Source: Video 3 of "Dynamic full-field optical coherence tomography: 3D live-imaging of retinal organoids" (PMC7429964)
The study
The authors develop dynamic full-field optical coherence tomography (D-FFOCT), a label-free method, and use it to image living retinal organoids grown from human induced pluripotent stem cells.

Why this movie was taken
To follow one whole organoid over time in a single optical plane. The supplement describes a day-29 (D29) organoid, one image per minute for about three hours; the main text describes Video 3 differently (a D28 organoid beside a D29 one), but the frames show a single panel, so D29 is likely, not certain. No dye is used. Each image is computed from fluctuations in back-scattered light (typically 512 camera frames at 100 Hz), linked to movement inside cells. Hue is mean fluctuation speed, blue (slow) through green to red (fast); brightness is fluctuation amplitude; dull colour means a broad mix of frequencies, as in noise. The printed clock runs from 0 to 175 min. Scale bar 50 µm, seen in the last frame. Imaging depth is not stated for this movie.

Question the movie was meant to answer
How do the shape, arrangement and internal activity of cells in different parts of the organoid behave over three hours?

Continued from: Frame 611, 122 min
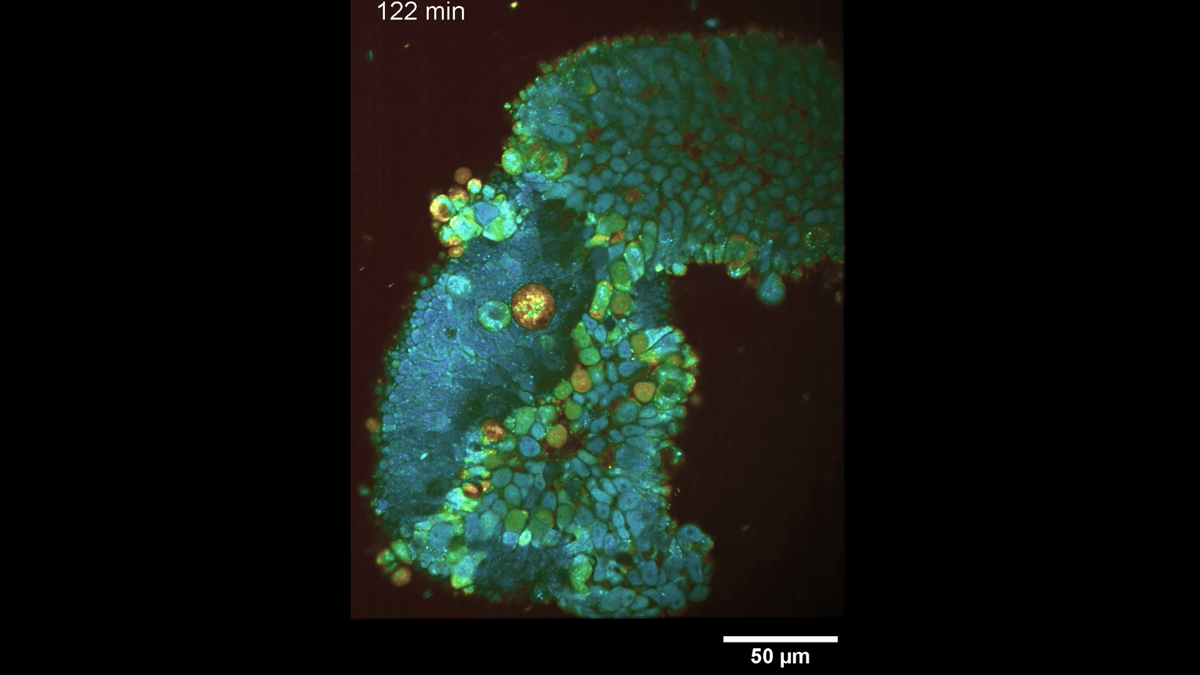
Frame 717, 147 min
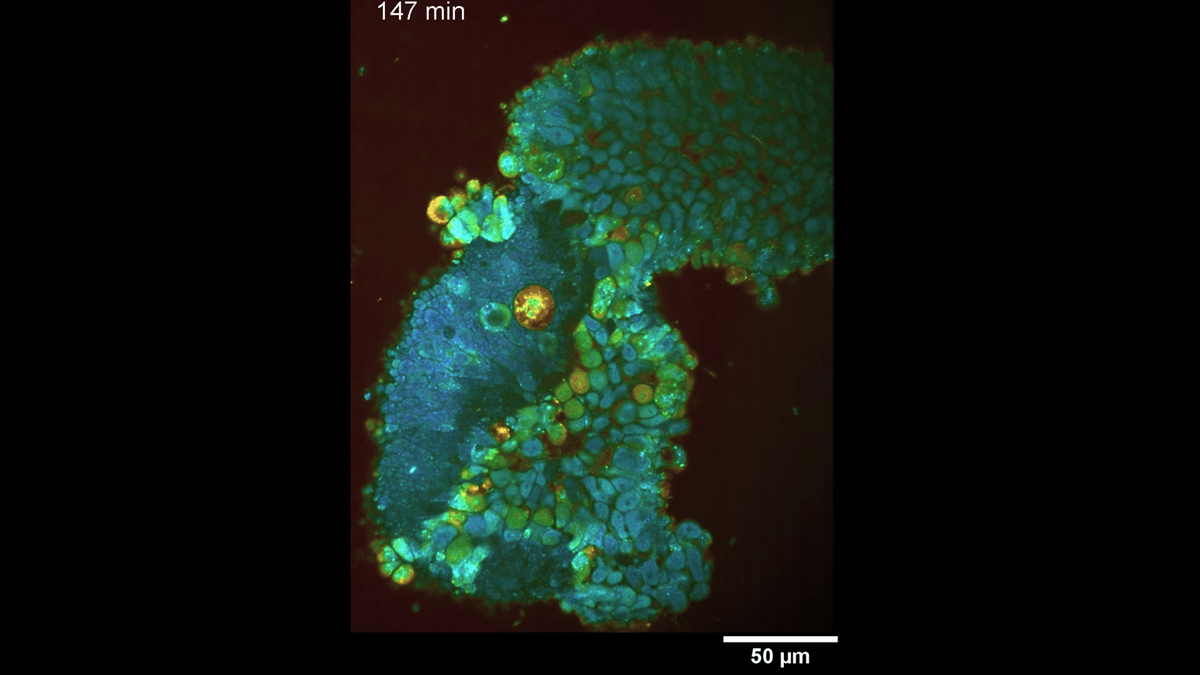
The round, granular fast body on the weak band's inner border narrows from about 10.5 to 9 µm, and its activity concentrates into one bright clump. That fits condensation, as in apoptosis, although a round cell that has just widened and now narrows could equally be leaving the optical plane. A small fast body also appears on the lower border by about 143 minutes.

The outermost body at the lobe junction loses its dark core by about 130 minutes, then starts to show it again from about 140. The compartment has probably shifted out of the plane and back rather than collapsed. The quiet cell beside it shrinks in section to a thin wedge between elongated, active cells, and clearer wedge-shaped cells emerge at the lower tip. In the loosely packed region, the polygonal cell near the margin loses its fast state, while the smooth cells on the inner border and beside the large round margin cell keep it. The one beside the rosette-like centre now has a fast rim around a granular interior. Drift through depth could explain much of this.

The two large bodies remain distinct: the slower's quiet core deepens, while the faster narrows slightly, from about 20 to 19.4 µm, with its granules still clustered centrally.

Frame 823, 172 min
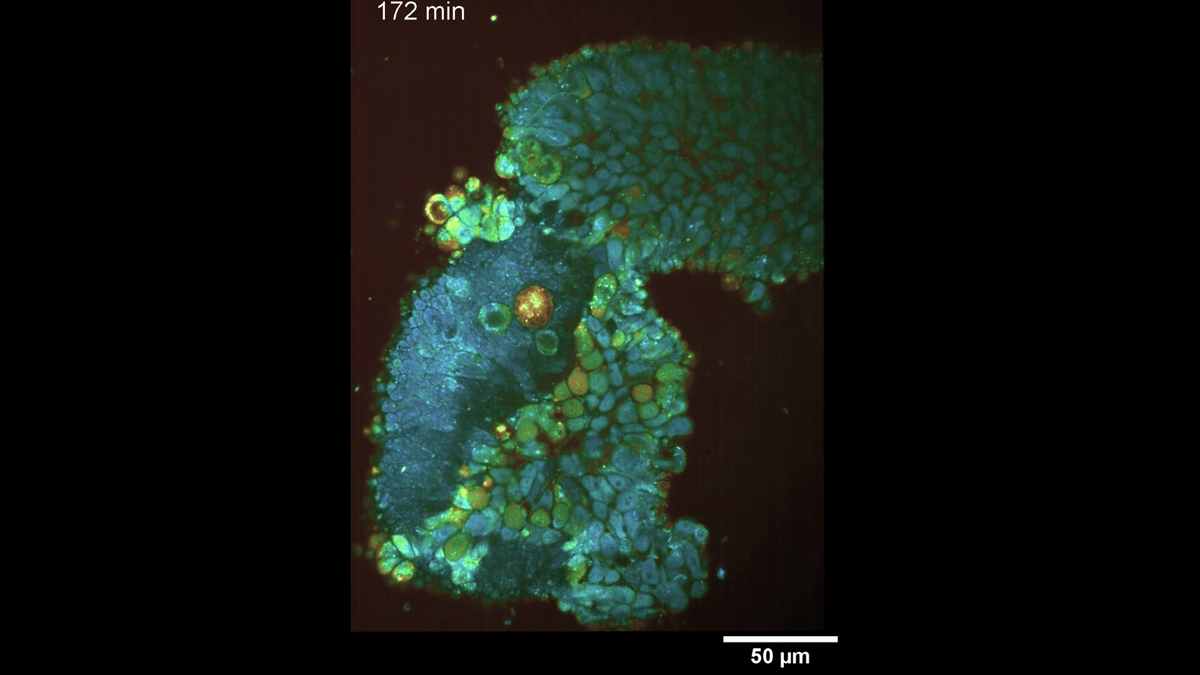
A third rounded cell with an active rim and quiet core emerges in the weak band, close to the two large bodies. It is only a faint ring about 9 µm wide at 147 min, sharpens from about 159 and is distinct, at 10-11 µm, by 172. A smaller profile has occupied this spot since the start, so this is probably the same cell cut nearer its middle rather than new swelling. Such cells therefore recur here and may share a swollen or vacuolated state. New cell outlines at the lower lobe's outer edge and upper lobe's tip fit the same slow drift through depth.

On the inner border, the fast remnant shrinks to a bright clump about 6.5 µm across. This fits condensation and breakdown, but also a cell leaving the plane. Nearby, a round, smooth, fast cell comes into view and is distinct by about 166 min, so this state keeps appearing in single cells.

The outermost junction body's dark core widens until a fast rim surrounds it, consistent with a lasting compartment that the plane cuts at different levels. The faster large body narrows from about 19.4 to 18.5 µm; its granules look finer but stay centrally clustered, while its slower neighbour keeps its core.

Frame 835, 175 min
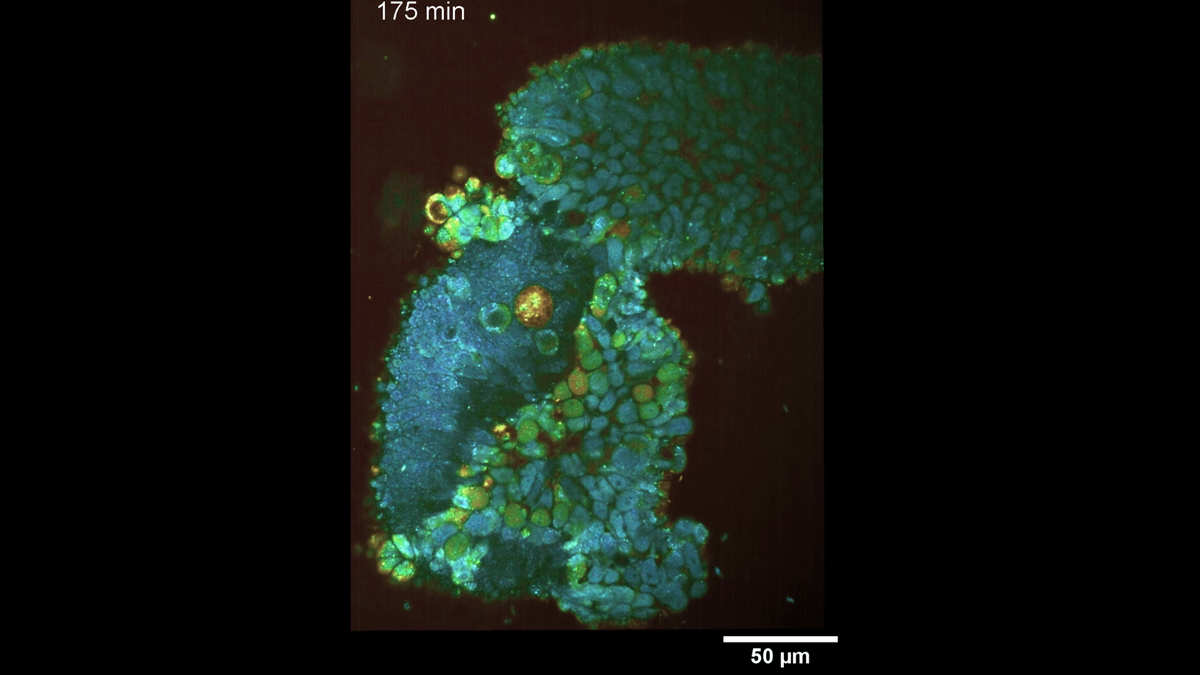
The organoid barely changes over these last three minutes, and that separates the timescales. Granules in the faster large body keep rearranging from minute to minute, while its size and fast activity hold. Its slower neighbour and the third rounded cell keep their quiet cores, and the outermost junction body keeps its dark core inside a fast rim. The smooth, fast cells of the loosely packed region also hold their state, so these patterns are not measurement flicker. On the inner border the small, fast remnant persists without shrinking further, which is compatible with condensed debris.

Across the 175 minutes, the regional layout lasts for hours and organelles rearrange within minutes. Between these, the cell profiles lying in the plane are largely replaced or recut over about one to two hours, so part of the change in single cells is a change of depth. Fast-fluctuating signal increases mainly at the lobe junction and along the weak band's inner border, probably in stressed or dying cells, while the outer layer of small profiles stays slow throughout. No clear division was identified, and drift through focus and the lack of a death marker leave these cell fates unproven.

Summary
This day-29 human retinal organoid keeps its regional organisation for 175 minutes while the cells seen in the plane, and their internal activity, change. Its layout is in place at 0 min: an outer layer of small profiles beside a weakly active, streaked band, loosely packed cells arranged like a rosette, and a quieter adjoining lobe. Moving organelles probably supply much of the signal, so a changed signal can mean altered transport, crowding or cytoskeletal restraint, or a different level of the same cell.

Rounded active cells appear at the lobe junction from about 12 min, form a cluster by about 60 and remain at 175. Scattered cells turn smooth and fast-fluctuating, most clearly between 80 and 95 min. One large granular body grows fast and broad in its motion, and its granules cluster centrally by 122. It widens in section from about 17 µm at 0 min to 20 at 122, then narrows to about 18 at 175. Its neighbour's quiet core fills between about 50 and 96 min and clears again from 105 to 140. An inner-border cell widens to about 10.5 µm by 122 and then shrinks to a fast clump of about 6.5 by 172.

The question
The movie answers this partly. Overall shape and regional packing persist, although the lobe junction and outlines of the margin change. Activity differs by region: the outer layer and the upper lobe stay mostly slow, while fast signal increases at the junction, along the weak band's inner border and, until about 122 min, in scattered loosely packed cells. Organelles rearrange within minutes.

Fate is not answered. I identified no clear division, and death is only inferred. Drift through depth is probably large enough to matter: profiles widen and narrow smoothly, and the cell pattern in the plane is largely lost over one to two hours. In the D28 organoid's depth stack, a shift of several micrometres has a similar effect. A fixed 20 µm sphere moving by roughly 10 µm could alone give the large body's rise and fall in width. Appearing, vanishing or resizing cells therefore cannot be separated from a change of level, and one organoid cannot show what is typical.

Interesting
Smooth, fast cells become more numerous until about 122 min, mainly along the weak band's inner border and in the loosely packed region, and some then fade. This could be a stress or early death state with loosened cytoplasm; the authors label a similar cell in their D28 movie as dying, and an early wave of apoptosis, dense at day 32, occurs in other human retinal organoids (PMC13181862). The state lasts too long for an ordinary division, which took about 16 minutes from prometaphase to telophase elsewhere (PMC10539404). I am fairly confident that the state exists, but less so of its cause. Live mitochondrial-potential, caspase and membrane-integrity dyes, with and without a caspase inhibitor, would test it.

Rounded cells gather at the lobe junction and mostly stay attached. They may be extruded cells held by adhesion, or cells responding to stress where the lobes meet. My confidence that they newly gathered is low, because they sharpen in place as cells entering the plane would. Volumetric time-lapse with membrane and death markers would decide.

Large round cells with an active rim and quiet core recur: two profiles at the upper lobe's tip, the first visible from about 72 min, resemble those in the weak band. They could be vacuolated, engulfing or swollen cells. The pattern is clear, its identity uncertain. Nuclear and lysosomal dyes followed by electron microscopy of the same cells would distinguish these.

